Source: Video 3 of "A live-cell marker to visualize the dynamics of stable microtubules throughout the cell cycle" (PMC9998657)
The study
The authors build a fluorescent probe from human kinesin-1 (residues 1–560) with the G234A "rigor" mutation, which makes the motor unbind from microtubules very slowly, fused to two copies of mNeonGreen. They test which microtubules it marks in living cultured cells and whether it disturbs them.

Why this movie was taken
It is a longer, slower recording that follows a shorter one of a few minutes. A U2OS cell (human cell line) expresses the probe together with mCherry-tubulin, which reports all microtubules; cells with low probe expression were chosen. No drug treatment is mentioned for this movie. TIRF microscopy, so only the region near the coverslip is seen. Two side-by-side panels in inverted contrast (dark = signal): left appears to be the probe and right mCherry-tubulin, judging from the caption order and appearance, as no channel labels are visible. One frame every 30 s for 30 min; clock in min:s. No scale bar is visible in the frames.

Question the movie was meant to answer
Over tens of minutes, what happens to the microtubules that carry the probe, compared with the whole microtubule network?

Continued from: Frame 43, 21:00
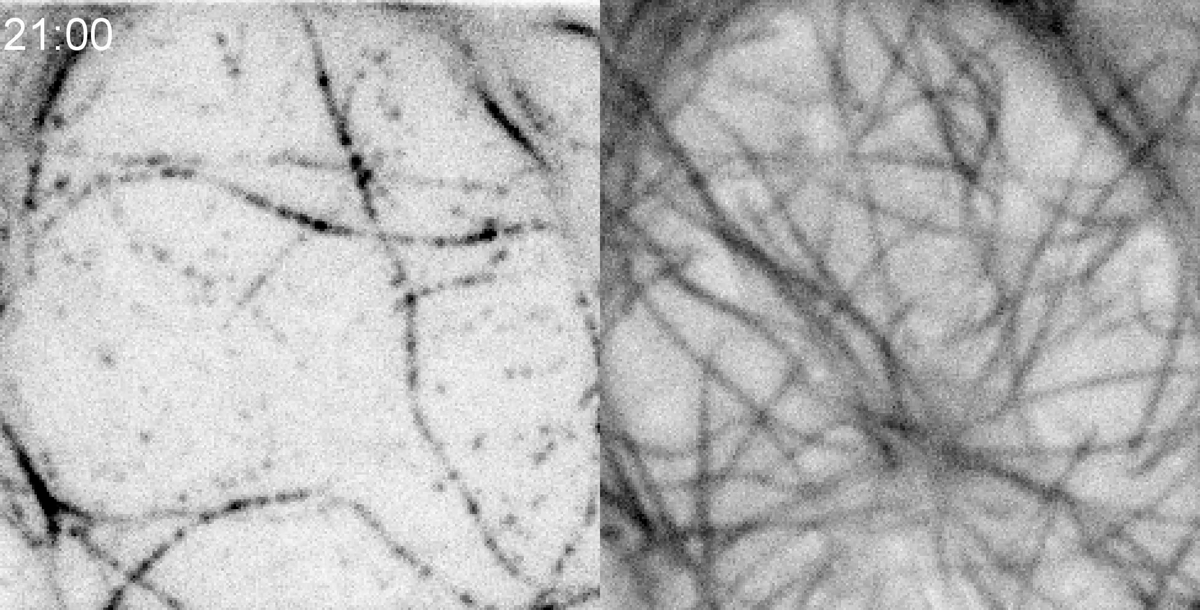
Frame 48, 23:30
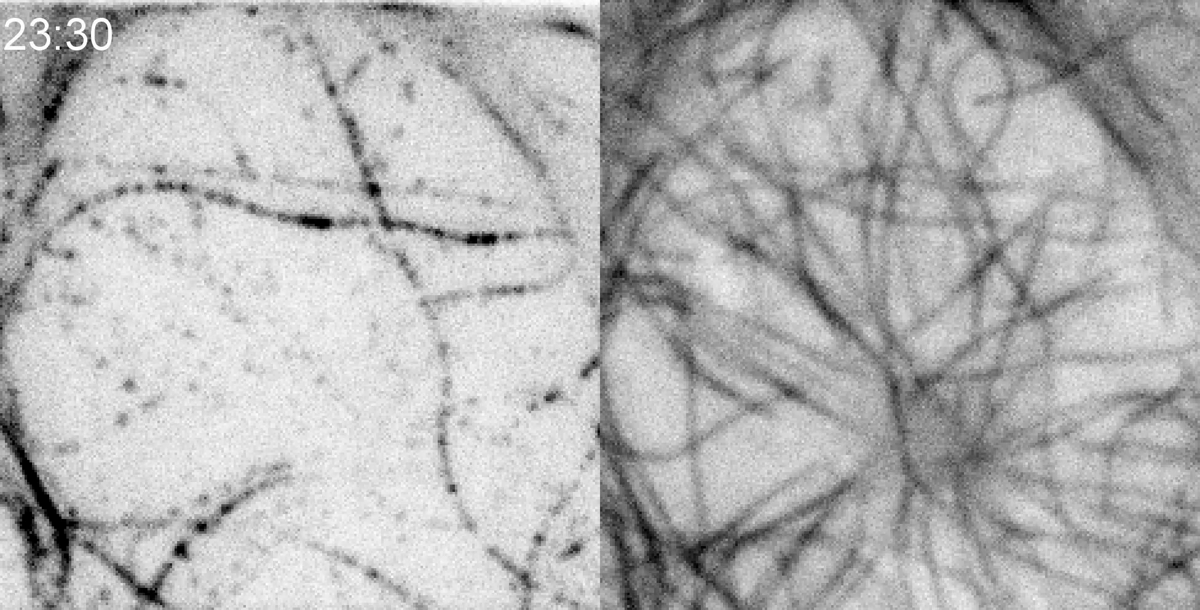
The main probe-marked microtubules survive another 2.5 minutes of bending, and the motor stays parked on them. Two dense probe patches on the cross-cell track keep nearly the same positions in every frame, as expected for a rigor motor that barely walks or releases. That track sharpens into a peak by 22:00, where a beaded arm meets it, then relaxes to a smooth arch by 23:30, probably as a sideways pull eases. The fainter filament alongside it also persists. The long curved track's step smooths into a broad bow.

Meanwhile, the tubulin-labelled radial filaments gather into a very thick arc by 22:00 and splay within 30 s, again carrying only scattered probe, about a tenth of the cross-cell track's signal, so crowding alone does not recruit it. By 23:00 the filaments no longer meet at one point but at nodes around a paler centre, so the focus may contain more than one organising site.

The hooked track and beaded arch separate by 22:00, the tip of one lying beside the start of the other, so they are probably two overlapping filaments. The transverse segment brightens again at 21:30, and such quick recovery fits tilting in the TIRF layer better than motor loss and rebinding.

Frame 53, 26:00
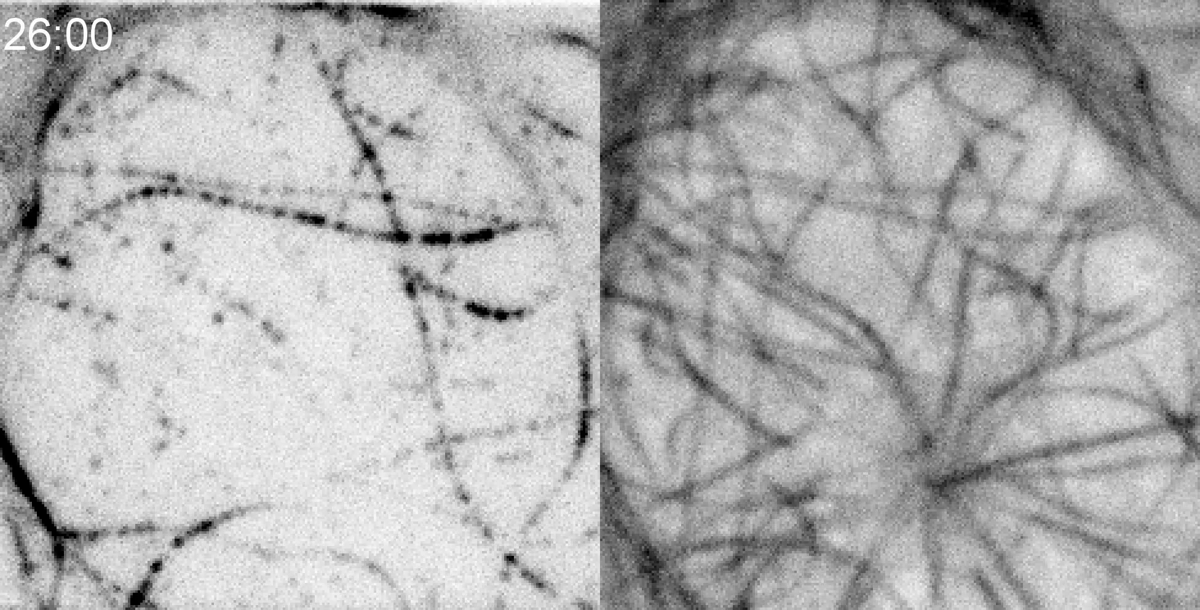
The tubulin-labelled array is rebuilt around its focus again, while the main probe-marked tracks pass 26 minutes. In mCherry-tubulin, the thick bundle from the focus toward the lower cell margin breaks up by 25:00. Another on the opposite flank thickens at 25:30, then splays by 26:00. Filaments meet at two or three nodes around a paler centre at 24:00 and 24:30; the focus then becomes a dense bar at 25:00 and a thinner meeting point by 26:00.

The cross-cell track flattens by 24:30 and regains its arch by 26:00, probably as sideways forces change. The inner probe patch holds its place, but beyond the crossing one patch becomes a longer dense stretch by 26:00. The fainter filament alongside converges with the track there, so overlap is the likeliest cause, though new binding or closer contact with the coverslip could contribute. The long curved and hooked tracks also survive.

The transverse segment bows into a sagging arc and brightens. At 24:00 and 24:30 it appears continuous with the track along the cell edge, so it is probably the curled end of a longer microtubule.

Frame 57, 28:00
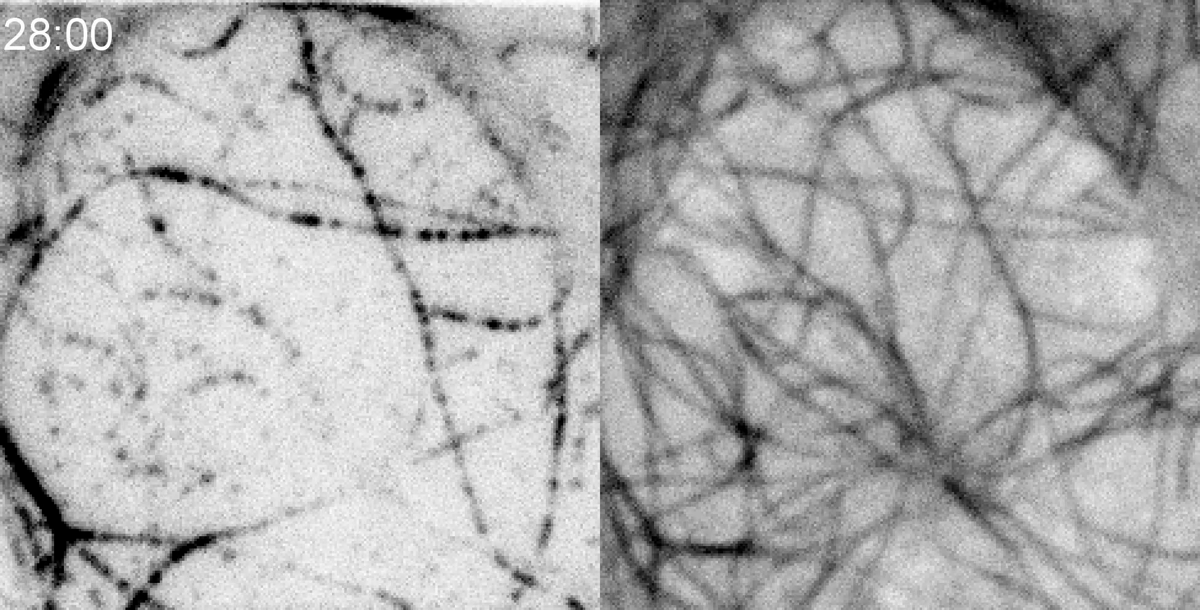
The main probe-marked microtubules have now lasted 28 minutes, still bending while the mCherry-tubulin array around them is rebuilt. The long curved track kinks just below its crossing at 26:30, then straightens by 28:00, when a tubulin filament clearly follows its upper part. This repeated recovery suggests passing mechanical loads rather than breakage. The cross-cell track keeps its arch and both inner probe patches. The dense stretch beyond the crossing reverts to separate beads, so its earlier gain was probably overlap or closer coverslip contact rather than lasting new binding.

The hooked track draws alongside a marked track running in from the cell edge, with dense probe where they touch from 27:00, which fits overlap; the beaded arch, now faint, lies apart from both. In the cell interior, lightly marked curved pieces change position between frames.

Among the tubulin-labelled microtubules, the thick bundle beside the focus disperses by 26:30, another thickens on the opposite flank at 27:30, and filaments converge into a separate dense knot by 28:00. That knot has almost no probe, so tubulin crowding again fails to recruit it.

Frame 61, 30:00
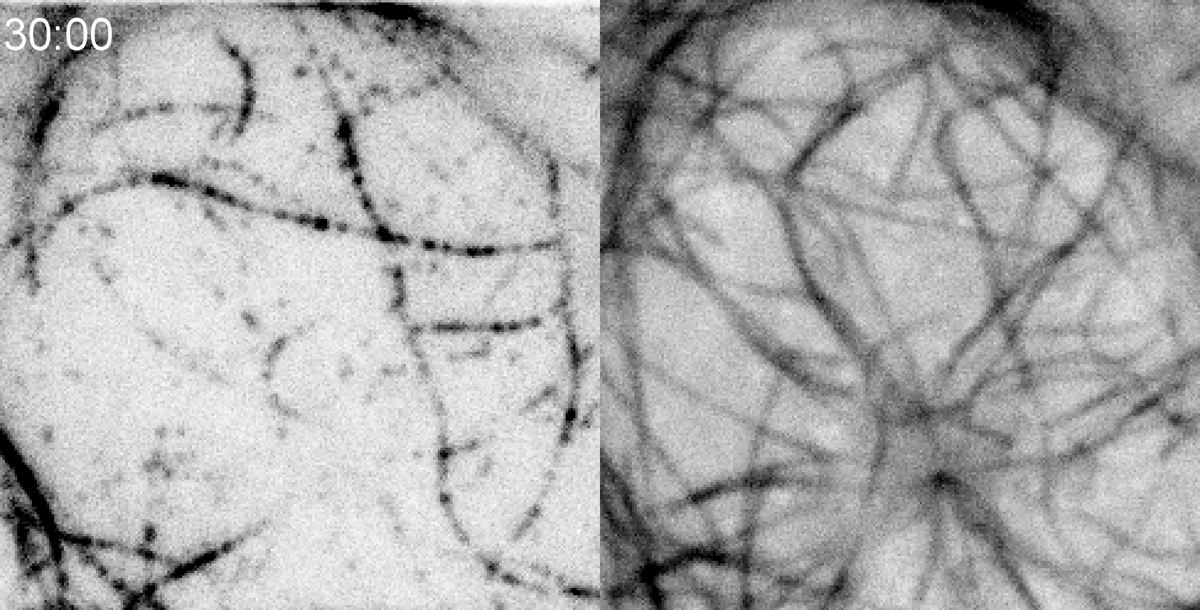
The main probe-marked microtubules complete the 30 minutes still recognisable, while the mCherry-tubulin array around them is redrawn once more. The cross-cell track keeps its inner probe patch and smooth slope. The long curved track bends below the crossing and bows near its lower end by 30:00; its stretch above the crossing looks denser from 29:30, perhaps through overlap or closer coverslip contact. The transverse segment straightens and the hooked track survives. A short marked piece at the upper edge curls into a hook at 29:30 and swings upright by 30:00, probably pushed or pulled by motors.

In mCherry-tubulin, the dense knot disperses by 29:00. Filaments converge on two neighbouring points at 29:00 and 30:00, as they did on separate nodes around 24:00, so the focus may be two sites, possibly separated centrioles.

The probe therefore marks a long-lived, flexible subset, though lightly marked pieces are more variable. Without an unlabelled control, this movie cannot show whether the rigor motor adds stability.

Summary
Microtubules in this U2OS cell form two populations. mCherry-tubulin shows a dense radial array that is rebuilt throughout: bundles form and splay within 30 s (04:30–05:00, 22:00–22:30), and the focus shifts, blurs and at times resolves into separate nodes (23:00–24:30, 29:00, 30:00). Turnover, sliding and movement out of the TIRF layer probably all contribute.

The slowly releasing kinesin-1 rigor motor decorates only a few microtubules. The thick bundle at 04:30 has about four times the tubulin signal of the cross-cell track but under a third of its probe. The cross-cell, long curved and hooked tracks can be followed from 00:00 to 30:00, although segments fade, return or overlap neighbours. They buckle and relax repeatedly (07:00–09:30, 11:00–13:00, 26:30–28:00) without visible breakage, so they are long-lived but flexible. Some marked pieces are mobile: a dense rod enters at 11:30, crosses the cross-cell track by 14:30, fades by 18:00, returns at full brightness at 19:30–20:00 and is gone by 21:00. Lightly marked microtubules are more variable, but some last: a beaded hook from 09:00 to about 20:30, and a faint filament beside the cross-cell track from about 20:00 to at least 28:00.

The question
The main probe-carrying microtubules persist for 30 minutes, bending and shifting, while the surrounding network is repeatedly reorganised. The movie answers this partly. The cross-cell track is present in all 61 frames with a faint tubulin counterpart each time; the other two main tracks can also be followed (compare 00:00, 07:30, 14:30, 23:30 and 30:00). They persist as filaments, not in place: both channels change position within minutes. Rapid rearrangement of the array is equally clear, but crowding and 30 s intervals prevent lifetime measurements for single unmarked microtubules. Not every marked piece stays visible: the short upper track is gone by 09:30, and the rod shows that disappearance need not mean disassembly. Nor can one cell without a probe-free control show whether the motor selects stable microtubules or helps stabilise them. Kinesin-1 prefers stable, modified microtubules (PMC2749942), yet microtubules held on a rigor-kinesin surface in vitro shrink about 60 times more slowly (PMC3921467), so low expression matters.

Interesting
1. Resilient, non-radial tracks. The cross-cell track bypasses the tubulin focus and recovers from sharp bends. It could be non-centrosomal and, as other work suggests for acetylated microtubules, resistant to mechanical damage. Its geometry and recovery are clear; origin and modification are guesses. Staining the same cell for acetylated and detyrosinated tubulin after imaging, and tracing filament ends, would test this.

2. Patchy motor binding. An inner and an outer probe patch keep nearly the same positions on the cross-cell track from 21:30 to 23:30, and the inner one to 30:00. They could mark local lattice states, cooperative binding or overlaps. Cryo-tomography finds that microtubules marked by this probe mostly have an expanded lattice (PMC11471893), but not whether it varies along one filament. I am fairly sure of the stability, but not the cause. Photobleaching single patches and super-resolution imaging would separate slow release from overlap.

3. Transport of a marked segment. The rod's front and rear move inward together (13:00–14:30), suggesting sliding, perhaps by dynein. A companion recording of another cell, at 1 s intervals, shows a marked microtubule sliding lengthwise with its bead pattern kept. Transport is likely; the motor is unknown. Photoconverted tubulin marks, plus-end tracking and acute dynein inhibition would test it.

